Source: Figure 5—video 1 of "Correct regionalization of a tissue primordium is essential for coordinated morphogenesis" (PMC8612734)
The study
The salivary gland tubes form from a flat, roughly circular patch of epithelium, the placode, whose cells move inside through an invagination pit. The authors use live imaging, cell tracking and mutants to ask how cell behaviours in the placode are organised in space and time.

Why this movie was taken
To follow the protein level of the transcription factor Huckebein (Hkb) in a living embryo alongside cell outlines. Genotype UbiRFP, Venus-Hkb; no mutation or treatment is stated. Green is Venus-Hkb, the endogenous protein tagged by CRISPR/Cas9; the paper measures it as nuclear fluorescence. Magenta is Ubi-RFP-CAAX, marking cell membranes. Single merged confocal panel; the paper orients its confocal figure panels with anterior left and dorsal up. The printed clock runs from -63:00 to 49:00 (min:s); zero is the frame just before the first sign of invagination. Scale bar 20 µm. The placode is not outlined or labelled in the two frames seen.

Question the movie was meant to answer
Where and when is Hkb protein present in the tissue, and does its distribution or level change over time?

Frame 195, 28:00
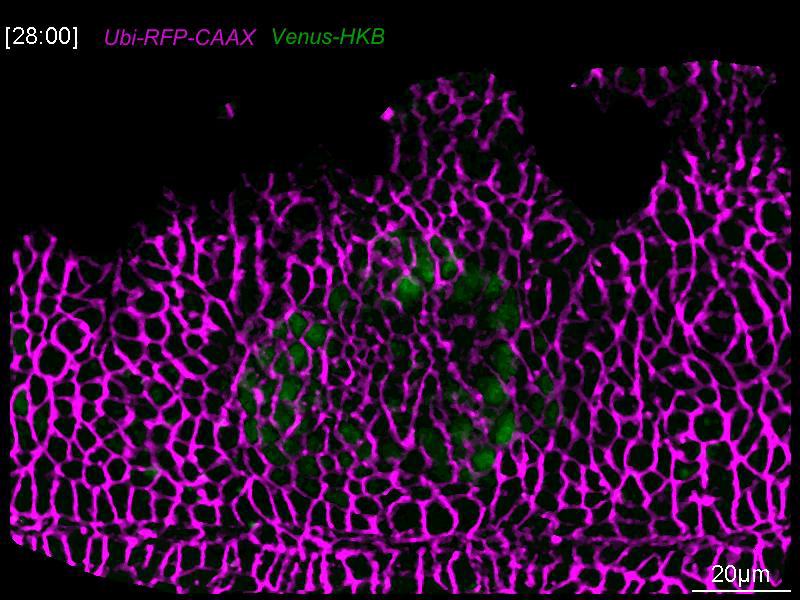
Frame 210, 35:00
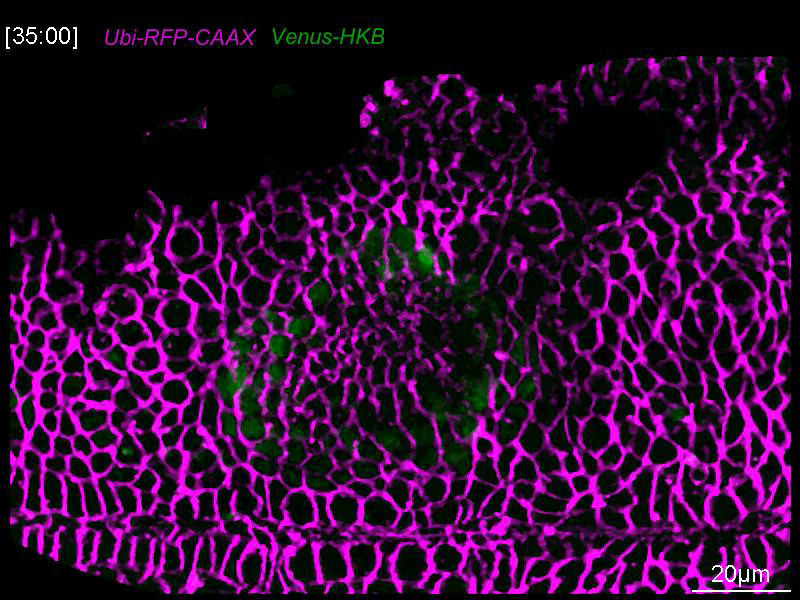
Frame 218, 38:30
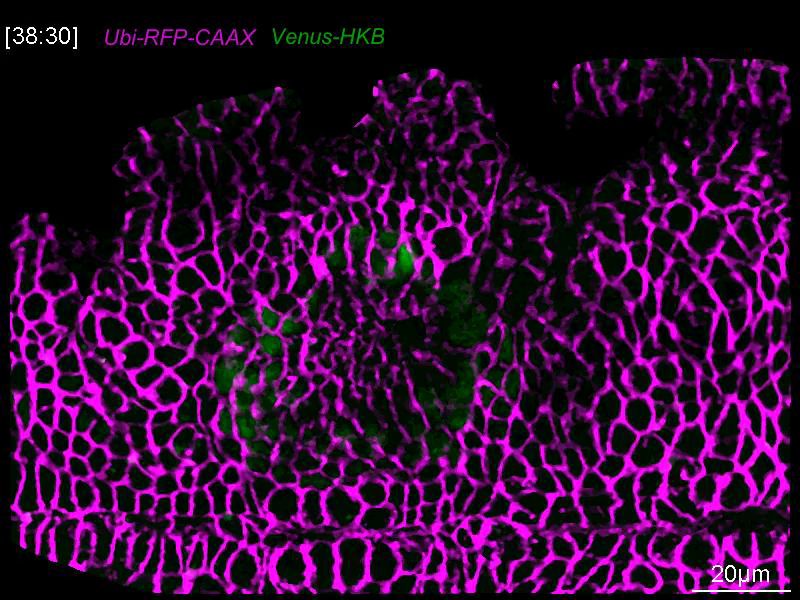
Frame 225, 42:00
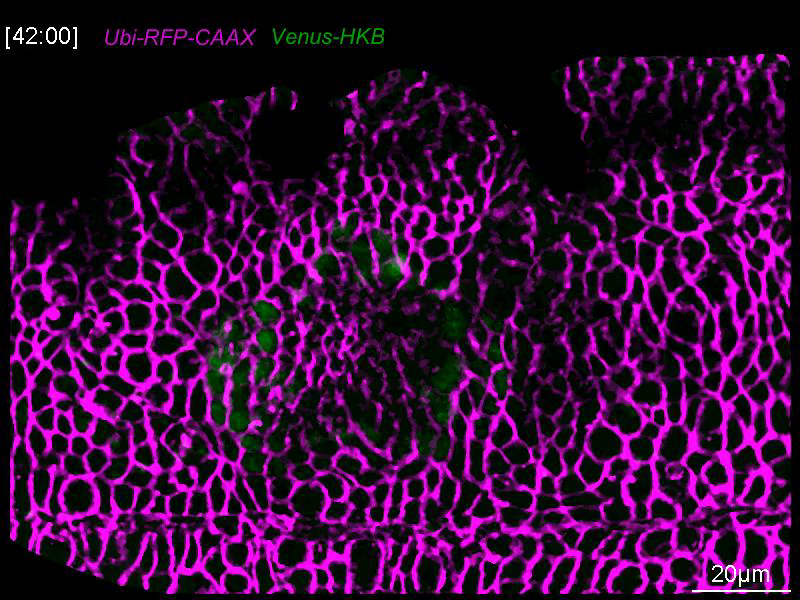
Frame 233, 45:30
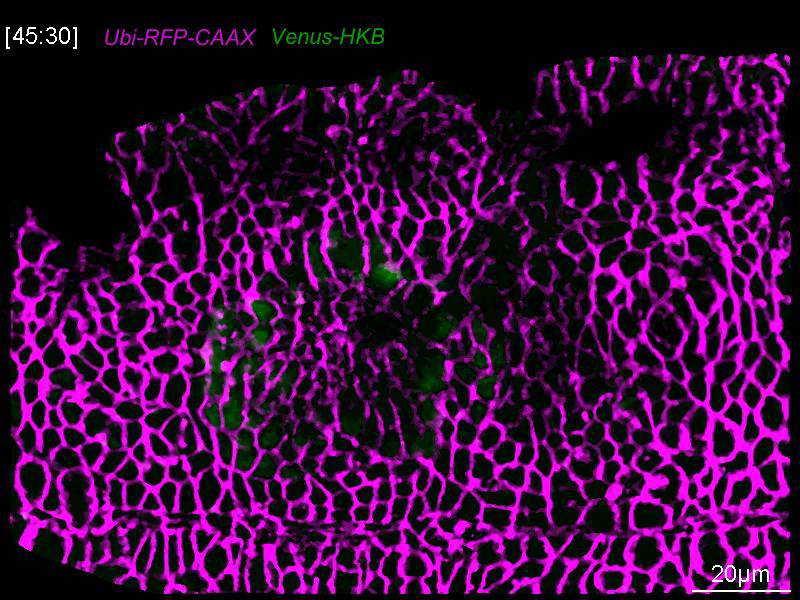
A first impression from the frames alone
The brightest late Hkb cells sit next to the pit, an exception to loss with pit proximity. Seen: from 28:00 to 49:00 a small dorsal group keeps some of the strongest nuclear Venus, although at 45:30 and 49:00 the membrane-poor gap lies only a cell or two ventral to it. The posterior arc, about as close to the pit, fades strongly. Inference: Hkb loss is not a simple function of distance to the pit. It may follow dorsoventral identity, the order in which cells are recruited, or the constriction state of each cell. The notes' rule (lost near the pit, kept far away) does not cover this group.

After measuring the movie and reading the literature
One bright Hkb nucleus persists beside the pit
In one embryo, the brightest late Huckebein nucleus lies on the dorsal rim about 11-17 micrometres from the salivary pit, which is where the paper's own average is still fairly high, so a special dorsal rule is not shown.

What could not be tested comes first. Only one supplied movie shows Hkb, it has no depth information or constant nuclear marker, and no cell was followed to internalisation. Everything below concerns one embryo and seven independent images.

What is seen. As the placode folds in, the brightest Hkb nucleus lies on the dorsal rim in 7 of 7 time points from 28:00 to 49:00, whatever the smoothing. It is not saturated, and at least two nuclei take that place in turn. It is hardly a bright group: from 35:00 on only one or two of the ten brightest nuclei are dorsal, and most are anterior. The cluster is part of the Hkb ring from time zero.

Is it an exception? Mostly not, by the paper's own plot. The nucleus lies about 12-17 um from the pit centre, with about 3 um of uncertainty. Fig. 5M, pooled from 885 late cells in 10 embryos, shows Hkb still near its plateau at 14-18 um and falling steeply only closer in. The nucleus dims as it approaches the gap. At 49:00, at 11.8 um, it is inside the near zone and still the brightest, which counts against this reading, although nuclear and apical positions need not coincide.

Is dorsal different from posterior? In raw signal, yes: at matched distance the dorsal median is higher in 6 of 7 time points, even without its brightest nucleus, and from time zero the dorsal remainder lost 18% against 69% for the posterior arc. This goes against a purely radial rule. But dorsal membranes also brighten while posterior ones do not, and after local normalisation dorsal is higher in only 2 of 7 time points. That correction is crude. In the Fkh movie the posterior mean near the pit halves while dorsal holds, though green is saturated there. So imaging geometry could create the side difference, and a biological one is neither shown nor excluded.

Other embryos. Fig. 5C/F, apparently a different embryo at +24 min, has a weak dorsal side and some bright posterior rim cells. The tracked wild-type movie shows dorsal far cells moving to the pit and disappearing, which fits late recruitment but has no Hkb.

Nearest known: the source paper. Only the split by side of the pit is left as new. PMC10869137 reports gland-wide loss by stages 12-14. A dorsoventral or recruitment-order rule remains a weak hypothesis, needing angle-resolved 3D data from several embryos.

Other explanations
1. Unequal imaging depth makes the posterior arc look too dim (about 30%). For: membrane brightness rises dorsally (138 to about 204) but stays near 150 posteriorly; after local normalisation the dorsal excess remains in only 2 of 7 time points; in the Fkh movie the mean posterior sector signal falls from 74 to 35 while dorsal stays near 72. Against: neighbouring dorsal nuclei differ more than two-fold; in hand boxes the normalised dorsal remainder is still above posterior at 31:30-45:30 and equal at 49:00 (arithmetic on); Fkh 90th percentiles stay high posteriorly, though saturated. Normalisation is crude: membranes partly saturate and come from another depth.

2. Dorsoventral identity or recruitment order controls Hkb loss (about 12%). For: the raw order posterior, then dorsal, with anterior level, and the distance-matched raw difference in 6 of 7. Against: 2 of 7 after normalisation, one embryo, Fig. 5F.

3. One unusual cell, for example compacting or dying (about 8%). For: compact and brightest at 38:30. Against: it is followed at three later time points without visible fragmentation.

Cells outside the placode: not supported, since the cluster is continuous with the Hkb ring from 0:00, but no outline was tracked.

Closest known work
PMC8612734 (opened; source, nearest): same reporter, and late Hkb by distance from the pit in 10 embryos. Left as new: only the split by side of the pit, in one embryo.

PMC10869137 (opened in passages): Hkb-mCherry strong in all gland cells at stage 11, reduced at stage 12, nearly gone by 14. Same loss over time; differs in having no order along the rim.

PMC12043239 (opened in passages): cites the dynamic Hkb and Fkh patterns only. PMC5338918 (opened in passages): states hkb and klar are limited to the dorsal posterior domain. Myat and Andrew 2000b, cited for dynamic hkb mRNA, was not found in the searches and not read; it could contain a dorsal pattern.

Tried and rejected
My first reading, that dorsal neighbours fade just as the posterior ones do, was too strong: from 0:00 they lose 18% against 69%, and the equality at 49:00 held for that one time point in hand boxes. Replaced by the distance-matched test.

Saturation rejected (raw maximum 189). Membrane bleed-through limited by masking bright membrane pixels. Global bleaching cannot explain an anterior arc that stays level. Repeated frames reduce the sample to 7 but do not make the pattern. Fkh movie as a depth control is limited: ends near +32 min and is saturated. Wild-type membrane and tracked movies have no nuclear signal.

